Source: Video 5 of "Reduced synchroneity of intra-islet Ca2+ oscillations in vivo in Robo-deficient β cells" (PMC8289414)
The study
The authors delete the receptors Robo1 and Robo2 only in mouse β cells (Robo βKO), which earlier work showed disturbs how endocrine cell types are arranged in the islet. They image islets inside the intact pancreas of anaesthetised mice to ask how islet architecture relates to β cell calcium activity after glucose.

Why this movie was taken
It is one of the Robo βKO recordings, to be compared with control islets. Red is nuclear H2B-mCherry, marking lineage-traced β cells. Green is GCaMP6s, a calcium sensor (brighter when calcium rises) delivered by AAV8 under an insulin promoter; its expression is mosaic, so not every β cell reports. Glucose was injected intraperitoneally and recording began once blood glucose exceeded 200 mg/dL. Single panel, multiphoton; z-stacks of three slices 8 µm apart at about 0.2 Hz (about 5 s apart) for about 10 min; how the slices are displayed is not stated. Clock in min:s. Scale bar 100 µm. The tissue may shift during imaging.

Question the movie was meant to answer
How does β cell calcium behave over time after glucose in a Robo βKO islet, and how does its timing compare between parts of the islet?

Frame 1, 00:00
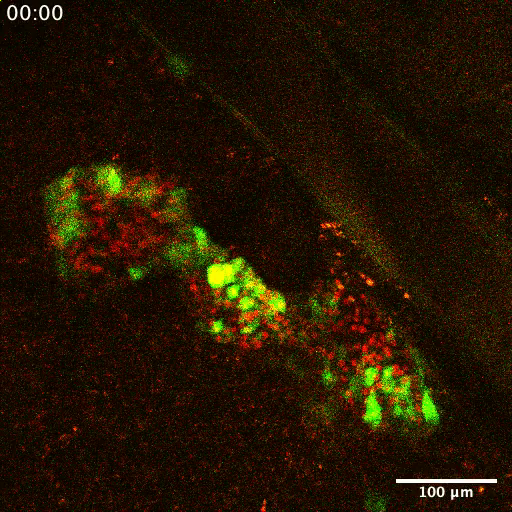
The β cells here form an elongated endocrine mass of roughly 450 µm inside the living, perfused pancreas, with H2B-mCherry nuclei clustered in three lobes joined by narrower bridges. Whether this is one lobed islet or several abutting ones cannot be told from these slices.

In a β cell, glucose metabolism raises ATP, which closes K-ATP channels; the membrane depolarises, voltage-gated calcium channels open, and the calcium that enters triggers insulin release. In control islets, connexin-36 gap junctions pass depolarisation between neighbouring β cells, so their oscillations tend to rise and fall together. Robo1/2 loss disturbs how endocrine cells are arranged, which could interrupt these β-β contacts; the recording tests whether the lobes still keep common time.

Blood glucose is already above 200 mg/dL, so the β cells should be stimulated. GCaMP6s is strongest in a cluster in the middle lobe and in scattered cells at the tip of one end lobe, while the other end lobe reports dimly, mostly around its rim. Many labelled nuclei lack GCaMP signal, in keeping with mosaic delivery or low calcium. A single frame cannot separate high calcium from high sensor expression or better focus, so only changes within the same cells over time will reveal activity and its timing.

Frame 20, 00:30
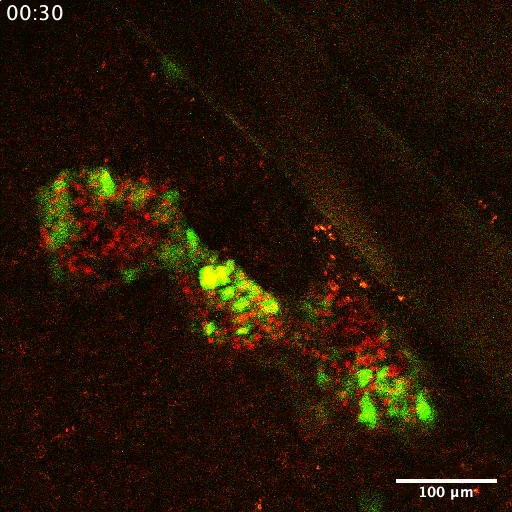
The β cells hold a steady calcium level over these 30 s. The same cells report GCaMP6s strongly in the middle lobe and at the tip of the far lobe, the rim of the other end lobe stays dim, and no group rises or falls beyond frame-to-frame flicker. The labelled nuclei and the surrounding tissue move together by about a cell diameter, so the small differences at the end of the interval probably come from the living pancreas shifting, which also slightly changes which cells are in focus.

In isolated mouse islets, glucose-driven oscillations take from tens of seconds to several minutes. This interval therefore argues against large, fast oscillations in the reporting cells, but a slower cycle could be between pulses or on a plateau. The brightest cells may be near display saturation, hiding modest rises. With no pulse to time, the lobes' coordination remains untested: shared quiet is not evidence of synchrony.

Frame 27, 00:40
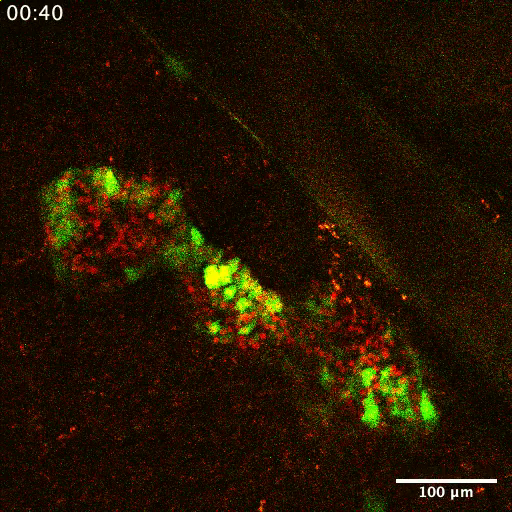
The β cells still show no calcium pulse in any lobe: over these 10 s the same cells in the middle lobe and at the far tip report strongly, and the rim of the other end lobe stays dim. GCaMP6s and H2B-mCherry nuclei shift together by roughly half a cell diameter, along with the surrounding tissue. The nuclei also blur and sharpen, so small differences in cell outline, such as in the brightest middle-lobe cluster, reflect the moving pancreas and focus rather than calcium entry.

After 40 s, the unchanged ranking of cells makes it more likely that uneven sensor expression sets much of the brightness pattern, although a sustained calcium plateau in the bright cells would look the same. Sampling every 5 s or so would also miss or average out brief calcium spikes. The lobes' relative timing remains untested until one of them rises or falls.

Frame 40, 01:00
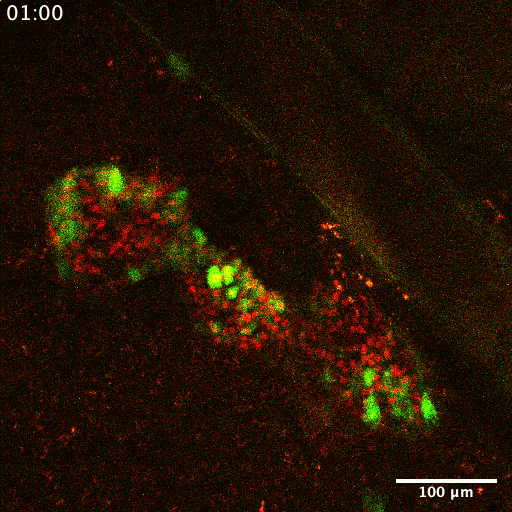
The β cells of the middle and far lobes now lower their calcium, the first clear change in the recording. GCaMP6s begins to weaken at about 00:50-00:55 and is plainly lower by 01:00: the brightest middle-lobe pair separates into two distinct cells, their neighbours fade, and many far-lobe cells dim, although a few at its tip remain strong. H2B-mCherry nuclei stay as distinct, so loss of focus is unlikely to explain the fall.

The gradual decline fits the end of an active phase: β cells probably repolarise, voltage-gated channels close, and pumps clear calcium, with GCaMP6s's slow decay stretching the drop. The earlier steady signal was therefore at least partly a calcium plateau, not mainly uneven sensor expression as I had favoured.

The other end lobe's rim changes little, hinting that it does not share this fall, though its dim signal makes that tentative. The middle and far lobes fall together within the 5 s sampling, which does not prove that they are coupled.

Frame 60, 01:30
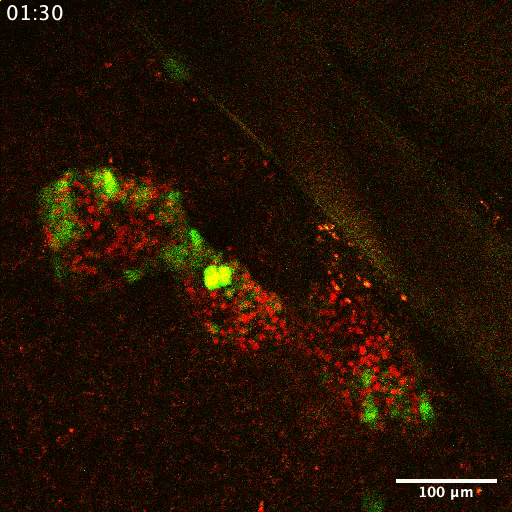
A small group of β cells starts a new calcium rise while the rest of the middle lobe and the far lobe are still falling. Until about 01:15 the decline continues, and the bright middle-lobe pair and the bridge cells toward the other end lobe are also lower. At 01:20 GCaMP6s turns upward in the diffuse bridge cells nearest the end lobe; by 01:25 it surges in the elongated bridge cell and in the pair, which merges into one saturated patch, and all stay high at 01:30. Neighbours within the middle lobe keep fading, with their H2B-mCherry nuclei sharp at 01:30, so a focus shift alone is a poor explanation.

The pair and bridge cells have probably depolarised again, reopening voltage-gated calcium channels. The end lobe's rim is still on its steady signal, and the cells closest to it rise first, so depolarising current may be entering from that side; the lead is only one sample, and spontaneous firing is possible. In well-coupled isolated islets, such a rise usually spreads within seconds; here it has not recruited the adjacent reporting cells by 01:30. Weak local coupling or still-refractory neighbours could explain that. Timing now differs within a lobe as well as between lobes.

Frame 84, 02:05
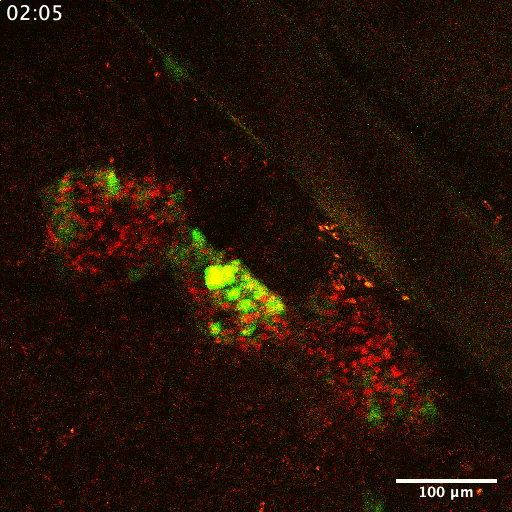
The middle lobe's β cells now enter a new calcium pulse as an ordered sweep, while the other end lobe repolarises. The bright pair and bridge cells hold raised GCaMP6s without their neighbours until 01:45. At 01:50 the pair's nearest neighbours and a cell at the lobe's opposite side brighten; the edge facing the far lobe follows about 5 s later, and by 02:00 most reporting cells across the lobe are high. At 02:05 dim reporters on the near side of the far lobe begin to rise, while the far tip is still fading.

This ordered recruitment within seconds argues that middle-lobe cells are still functionally coupled, probably through gap junctions. The roughly 25 s lag after the pair fits neighbours that had to recover excitability first, so the weak local coupling I suggested now looks less likely. The pair may have triggered the pulse or simply fired early.

The other end lobe's rim, previously steady, loses about a third or more of its signal between 01:55 and 02:05. Its nuclei are as sharp as before, so this is a real calcium fall, and the diffuse bridge cells beside it drop with it. The end lobe therefore leaves its plateau just as the middle lobe enters one. The rise has reached the junction with the far lobe, so some transmission there is possible.

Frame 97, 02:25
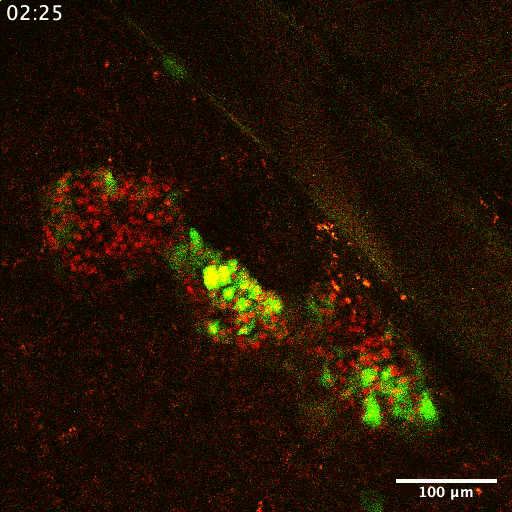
The β cells of the far lobe now join the calcium pulse, while the middle lobe holds its plateau. The dim reporters facing the middle lobe, which were already rising at 02:05, are followed at 02:10 by the tip cells and by several cells deeper in the lobe. GCaMP6s stays high through 02:25, even when H2B-mCherry nuclei blur, so focus alone cannot explain it. Such rapid recruitment suggests these cells depolarise as a coupled group.

The far lobe trails the middle lobe's recruitment by roughly 10-20 s, and its near side leads its tip by one sample. Slow transmission through sparse β-β contacts would produce this lag and this order. Independent oscillators with similar phases could still mimic it, because reporters near the junction are few and sampling is coarse.

The other end lobe's rim keeps fading, to a third or a half of its earlier signal, with sharp nuclei, supporting a real calcium fall and a different phase from the two active lobes.

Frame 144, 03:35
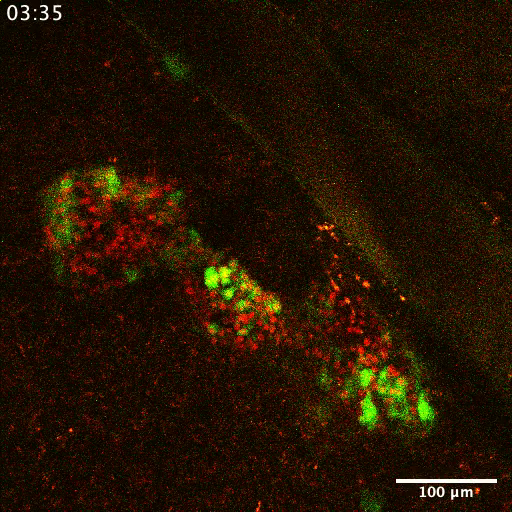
The end lobe's β cells now fire their own calcium pulse just as the middle lobe's pulse ends. Until 03:20 the middle and far lobes hold their plateaus while the end lobe's rim decays to near silence. The bridge cells fall first, at 03:25, and the rest of the middle lobe follows by 03:30-03:35, its bright pair resolving into separate cells. At 03:35 GCaMP6s rises all around the end lobe's rim. Opposite changes in adjacent regions cannot be explained by a focus shift alone.

Rim cells switching on together suggests that this lobe is coupled internally, although its centre has few reporters. The bridge cells fall slightly before the middle lobe and have not yet risen with the end lobe, so the functional boundary probably lies where the bridge meets the end lobe. Their early fall, and a brief sag in the diffuse bridge cells at about 02:40-02:50, could mean that the silent end lobe was drawing current from them, but that is a guess. A shared blood glucose change cannot by itself explain opposite phases; separate oscillators could.

The far lobe's tip stays high, so it need not end its pulse with the middle lobe, but the dim reporters facing the middle lobe lose about half their signal at 03:35, hinting at some influence across that junction. The middle lobe's two falls, about 2.5 min apart, suggest a slow oscillation. The end lobe rim's dim early signal was therefore probably a plateau in weakly reporting cells.

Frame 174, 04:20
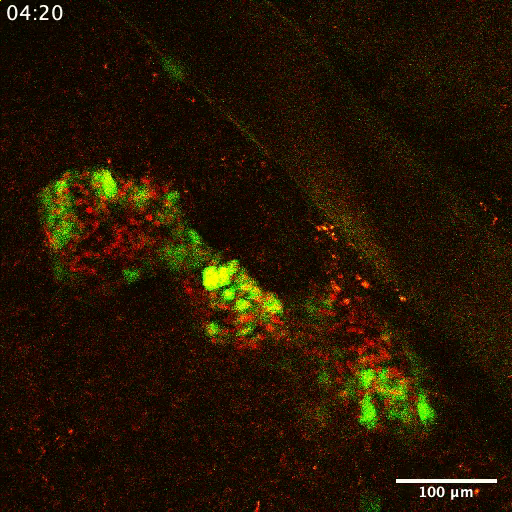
The middle lobe's β cells finish repolarising and then fire again together, while the end lobe stays on its plateau. GCaMP6s in most of the middle lobe falls to a trough by about 03:55-04:05. At 04:10 the edge facing the still-active far lobe and cells near the lobe's centre turn upward; the pair follows at 04:15, and by 04:20 it saturates and reporters across the lobe are bright. The whole lobe rises within about 10 s, without the earlier 25 s lag, and this time the pair does not lead. This strengthens the case for coupling within the lobe, and the far-facing start leaves room for a weak push from the far lobe. The pair's two onsets are nearly 3 min apart, supporting a slow, probably metabolically paced oscillation.

The end lobe stays high throughout the middle lobe's trough, so their present overlap is not synchrony. The diffuse bridge cells brighten with the end lobe from about 03:40, whereas the elongated cell beside them follows the middle lobe. The functional boundary therefore probably runs within the bridge, not at its end-lobe margin as I suggested.

The far lobe holds close to its plateau after 2 min, and the dim reporters facing the middle lobe recover by about 03:45, so it does not share the middle lobe's trough and restart.

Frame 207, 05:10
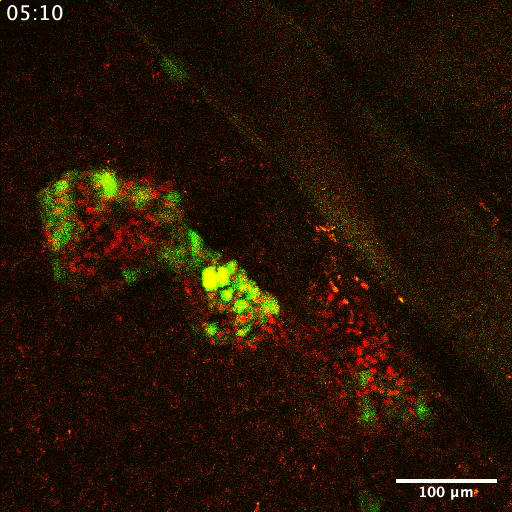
The far lobe's β cells now end their pulse together, while the middle and end lobes stay on their plateaus. GCaMP6s in the far lobe is still high at 04:25, drops clearly by 04:35-04:45 and then fades more slowly. By 05:10 only a few tip cells report, weakly. The dim reporters toward the middle lobe fall with the tip, and the H2B-mCherry nuclei are at least as distinct as before, so this is a real calcium fall. Collective repolarisation suggests coupling within the lobe, with pumps and slow sensor decay probably shaping the tail.

The two lobes fired within about 20 s of each other near 02:00, but since then the middle lobe has repolarised and fired again while the far lobe stayed on one long pulse, and the far lobe now falls silent while the middle lobe is active. Its two falls are about 3.5 min apart, against roughly 2.5 min for the middle lobe. Two cycles are few, but this drift favours separate oscillators over the slow transmission I considered earlier, or a junction that transmits only at times. The shared plateau of the middle and end lobes may likewise be passing overlap.

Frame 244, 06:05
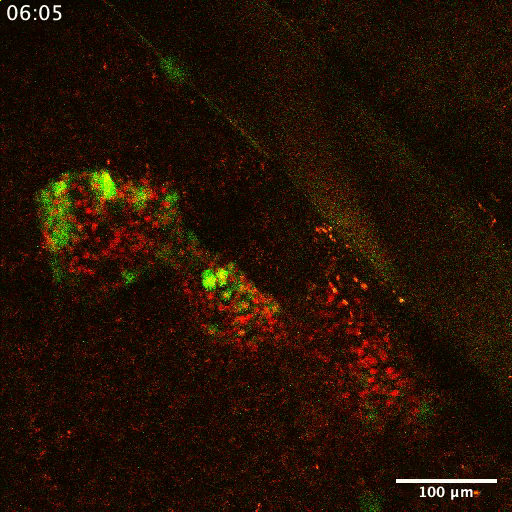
The middle lobe's β cells end their pulse together while the end lobe stays on its plateau, so the overlap I suspected was passing does come apart. GCaMP6s across the middle lobe is still high at 05:35, drops markedly by 05:45 and then declines more slowly to 06:05. The bright pair seems to lag, but saturation probably hides its early fall. H2B-mCherry nuclei are sharp at 05:55-06:05, so this is repolarisation and calcium clearance rather than defocus.

This third fall comes a little over 2 min after the second, so the middle lobe keeps a fairly regular slow rhythm. The end lobe's rim has now been high for about 2.5 min, outlasting the middle lobe's whole pulse, and the far lobe fades to near silence. Separate oscillators fit this best.

The diffuse bridge cells, which rose with the end lobe, now fade with the elongated cell and the middle lobe. The sharp boundary I placed within the bridge therefore looks too simple; these cells may be influenced by both lobes.

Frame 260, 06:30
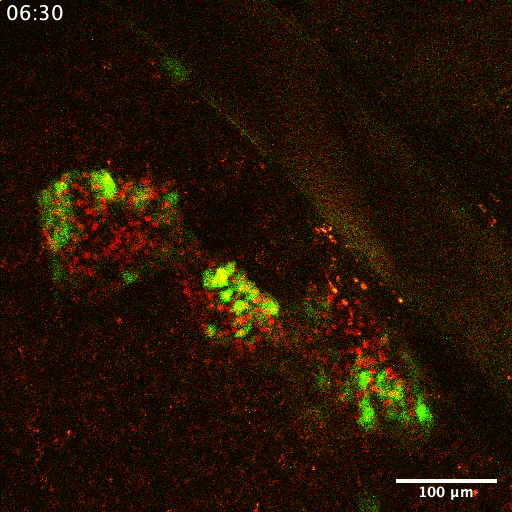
The far lobe's β cells fire a new pulse together, and the middle lobe follows in an ordered sweep. GCaMP6s rises at the far tip and in deeper cells by 06:10 and is high by 06:15, when dim reporters facing the middle lobe also brighten. The middle lobe's nearest edge starts at 06:20, its centre by 06:25, and the inner cell of the bright pair at 06:30. The pair's other cell, on the bridge side, is still low at 06:30, so the two cells do not fire as one unit.

This order suggests depolarisation spreading through gap junctions, crossing the middle lobe at roughly 10 µm/s, slow compared with the 20-200 µm/s estimated for waves in cultured islets (PMC3554663). The pair led earlier but now comes late, so it is not a fixed pacemaker.

The sequence revives weak transmission between far and middle lobes, which I had set aside for separate oscillators. Coincidence remains possible: far-lobe onsets are about 4 min apart, middle-lobe onsets a little over 2 min, and their order has reversed. The end lobe simply keeps its plateau, and the elongated and diffuse bridge cells stay dim, so they do not join this pulse by 06:30.

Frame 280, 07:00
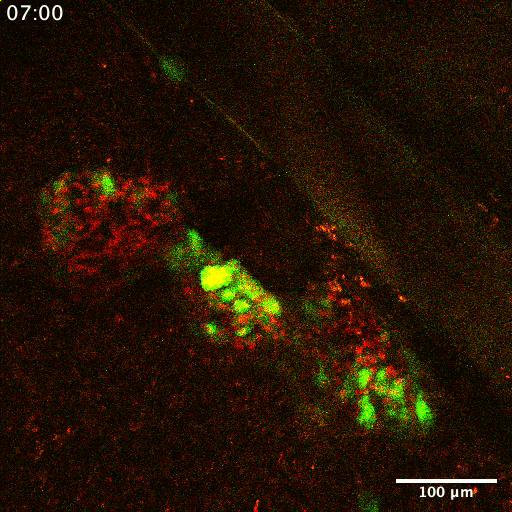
The end lobe's β cells now end their long pulse while the middle lobe's activation extends into the bridge. GCaMP6s around the end lobe's rim is still high at 06:40, weakens by 06:45 and fades through 07:00, leaving one patch clearly reporting. The fall begins while H2B-mCherry nuclei are distinct, so the later motion blur cannot explain it. This plateau lasted over 3 min and the lobe's two falls are more than 4.5 min apart, about twice the middle lobe's cycle.

The bridge-side cell of the bright pair finally fires at 06:40, about 10 s after its partner. The elongated and diffuse bridge cells start to rise in the same sample and strengthen to 07:00, the diffuse cells nearest the end lobe reaching their plateau last. The bridge therefore does join this pulse, late, extending the sweep that began in the far lobe. It rises beside an end lobe that is repolarising, which puts the functional boundary, for this cycle, back at the end-lobe margin. Weak coupling there could explain the block, as could end-lobe cells entering a refractory phase. The far and middle lobes stay on their plateaus.

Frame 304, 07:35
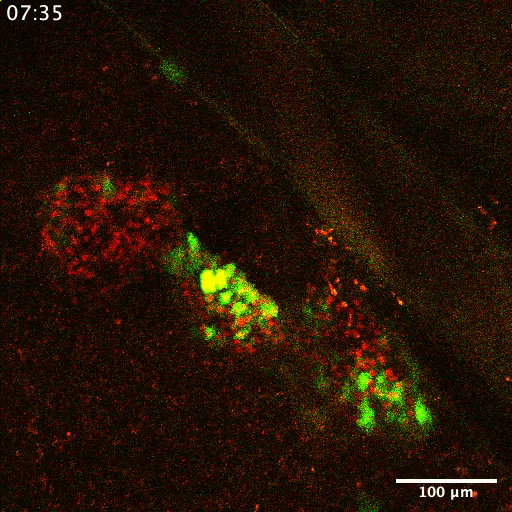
The end lobe's β cells complete their repolarisation while the middle and far lobes hold their calcium plateaus. The last patch reporting strongly on the end-lobe rim fades steadily through the interval, to a faint remnant by 07:35, while the rest of the rim is already close to silent. It began to weaken with the rest of the rim but takes about 20 s longer to lose half its signal. Its H2B-mCherry nuclei are at least as distinct as at 07:00, so this is calcium clearance rather than defocus. The slower fall could mean a slower exit in those cells, or simply more sensor there stretching the visible tail.

The elongated and diffuse bridge cells remain high beside this quiet lobe throughout, supporting a functional boundary at its margin for this cycle. Weak coupling and post-pulse refractoriness still both fit.

The middle lobe's bright pair becomes resolvable again, but its neighbours do not fade and focus has improved, so this is not yet evidence of repolarisation. Both active lobes have now been on plateau for over a minute, still within their earlier pulse lengths.

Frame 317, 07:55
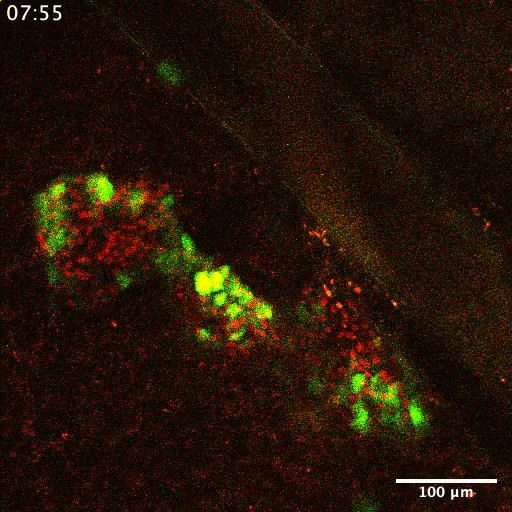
The end lobe's β cells fire a new calcium pulse together while the middle and far lobes stay on their plateaus. The end lobe is still quiet at 07:40; GCaMP6s rises at its outer edge and top patch by 07:45, with weaker reporters elsewhere, and is high around most of the rim by 07:50-07:55. Its H2B-mCherry nuclei were already distinct while it was quiet, so calcium entry explains this better than refocusing.

Recruitment of a rim about 130 µm across within roughly 10 s again suggests internal coupling. The side facing the bridge does not lead, although the bridge cells have been active for about a minute, so I see no sign of a wave entering there; sparse reporters and 5 s sampling could hide one. Onsets in this lobe are a little over 4 min apart, consistent with its own slow, probably metabolic rhythm, although release from refractoriness under weak bridge drive remains possible.

All three lobes are now high, but the end lobe joined over a minute late: overlap, not synchrony.

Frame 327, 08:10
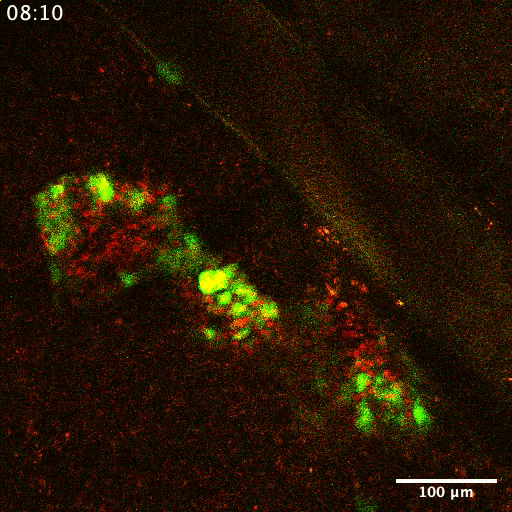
The β cells in all three lobes hold their calcium plateaus, and no group clearly starts or ends a pulse. GCaMP6s stays high around the end lobe's rim, through the bridge, across the middle lobe and at the far tip. The middle-lobe pair merges into one patch again by 08:05-08:10, but H2B-mCherry nuclei shift and blur at the same time and neighbouring cells do not brighten, so motion or focus explains it better than new calcium entry.

The middle lobe has now been active for about 1 min 45 s, somewhat longer than the roughly 1.5 min its cells as a group spent on each of the two earlier pulses. Depolarising current from the active end lobe, through weak coupling across the bridge, could be prolonging this plateau, but ordinary cycle-to-cycle variation would look the same. The far lobe, about 2 min in, is still within its previous pulse length. Because the lobes started at different times, their shared plateau shows overlapping activity; whether they end together will be more telling.

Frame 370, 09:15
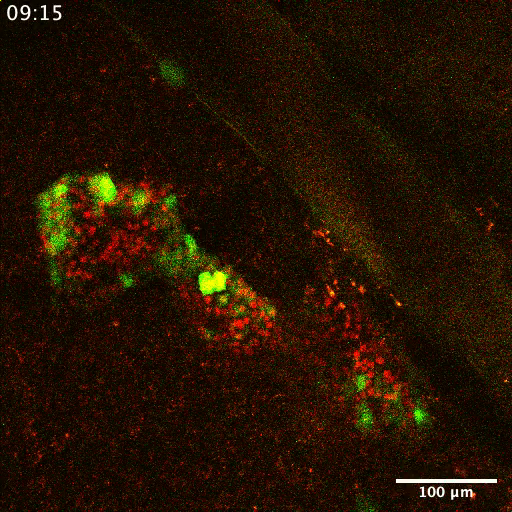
The β cells of the middle and far lobes repolarise almost together, while the end lobe, the bridge cells and the bright pair remain active. GCaMP6s is still high across the middle lobe at 08:50, clearly lower by 09:00 and down to about a third of its plateau in most of its cells, still falling, by 09:15. The far lobe fades over the same period, its reporters facing the middle lobe most and its tip least. H2B-mCherry nuclei are sharper at the end, so defocus is not the cause.

These two lobes started and stopped this pulse within about 20 s of each other, which favours intermittent weak coupling, although their different earlier cycles still allow coincidence.

The middle lobe's pulse lasted roughly 2.5 min, so the regular rhythm I described does not hold. Cells nearest the active end lobe stay on, as expected if it supplies depolarising current across the bridge. Saturation could mask a partial decline in the pair, but not in the dimmer bridge cells, which hold their level, so the functional boundary now lies on the middle-lobe side of the bridge.

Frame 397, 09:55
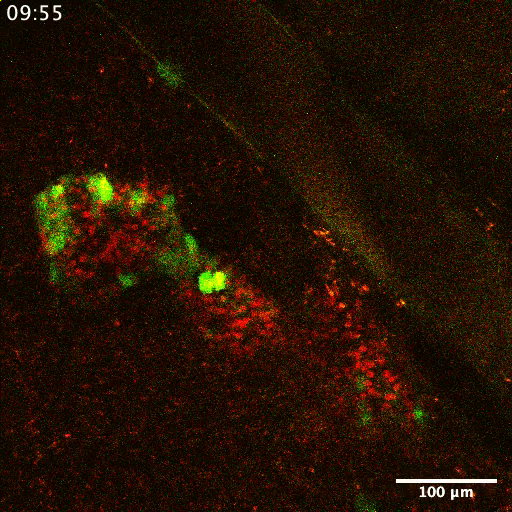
The β cells of the middle and far lobes complete their repolarisation together, while the end lobe, the bridge and the bright pair stay active. GCaMP6s in the middle lobe's small reporters fades to near background, and the far tip loses its remaining signal more gradually. Far-lobe H2B-mCherry nuclei stay distinct, and the end lobe keeps its plateau, so this is calcium clearance, though motion slightly blurs the middle lobe's last frame.

The pair and bridge cells are still clearly high almost a minute after the neighbouring cells began to fall. This supports the boundary I placed on the middle-lobe side of the bridge, with the pair now on the active side, probably held depolarised by current from the end lobe. In the last 5-10 s the elongated bridge cell and the pair slip by about a tenth to a fifth, and the pair's two cells begin to separate; that could be the start of their own repolarisation or the slight blur, and the recording ends before it can be told.

Across ten minutes, cells within each lobe mostly pulse together, while the lobes overlap without lasting synchrony. That fits strong local coupling and weak, intermittent links, but one recording cannot attribute it to Robo loss without controls.

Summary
Glucose metabolism probably paces these β cells by closing K-ATP channels, so calcium enters in slow pulses lasting about 1.5 to over 3 min. Most reporting cells within a lobe switch within seconds of each other, as expected if gap junctions couple them. The middle and far lobes fell from a plateau at 00:50-01:00. The bridge cells and the middle lobe's bright pair re-fired at 01:20-01:25; the pair's neighbours followed at 01:50, the far-facing edge at 01:55, and the far lobe at 02:05-02:10. The end lobe fell from 02:00 and fired again at 03:35, just after the bridge and middle lobe stopped. The middle lobe pulsed again from about 04:10 to 05:45, while the far lobe repolarised from 04:30. At 06:10-06:45 activity ran the other way: far lobe, middle lobe, inner pair cell, then bridge-side pair cell and bridge. The end lobe fell from 06:45 and re-fired at 07:45. The middle and far lobes repolarised from 09:00, leaving the end lobe, bridge and pair active at 09:55.

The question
The movie answers this partly. After glucose, β cell calcium oscillates slowly and repeatedly, coherently within each lobe but without lasting synchrony between lobes. The clearest frames are 05:10 (far lobe quiet, the others active), 07:35 (end lobe quiet, the others active) and 09:55 (end lobe, bridge and pair active, the others nearly silent). The middle and far lobes sometimes start or stop within about 20 s of each other, in order along the tissue, so weak, intermittent coupling is likely there. Two control recordings from the same study behave differently: reporting areas up to about 200 µm apart rise and fall together (median correlation about 0.9, against 0.1 across this mass). Another Robo βKO recording is also synchronous, so the deletion does not always break common timing. Unresolved are whether the lobes form one islet, what the many non-reporting cells do, and whether Robo loss causes the asynchrony here. That needs more islets and animals, with matched islet shapes.

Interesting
First, the bright pair and bridge cells change partners. They stay active with the middle lobe at 07:35 but with the end lobe at 09:55, and did much the same at 01:30. At 06:30 even the pair's two cells separate, the inner one firing about 10 s before the bridge-side one. They may be interface cells driven by either side. The switching is clear; the mechanism is a guess. Photostimulating one lobe, or ablating the bridge, would test it.

Second, no fixed leader appears, and the direction of recruitment reverses. Activity ran from bridge to pair to middle to far lobe at 01:20-02:10, and from far lobe to middle lobe to pair to bridge at 06:10-06:45. Leadership may depend on which neighbour is active and which cells have recovered excitability. Confidence is moderate, given few cycles and 5 s sampling; longer, faster imaging with repeated local stimulation could test it.

Third, the end lobe reports mainly at its rim, although its centre is full of lineage-labelled nuclei. Uneven AAV delivery is likely, but low insulin-promoter activity or quieter cells are possible. A transgenic GCaMP, with insulin and connexin-36 staining of the same islet, would distinguish these.

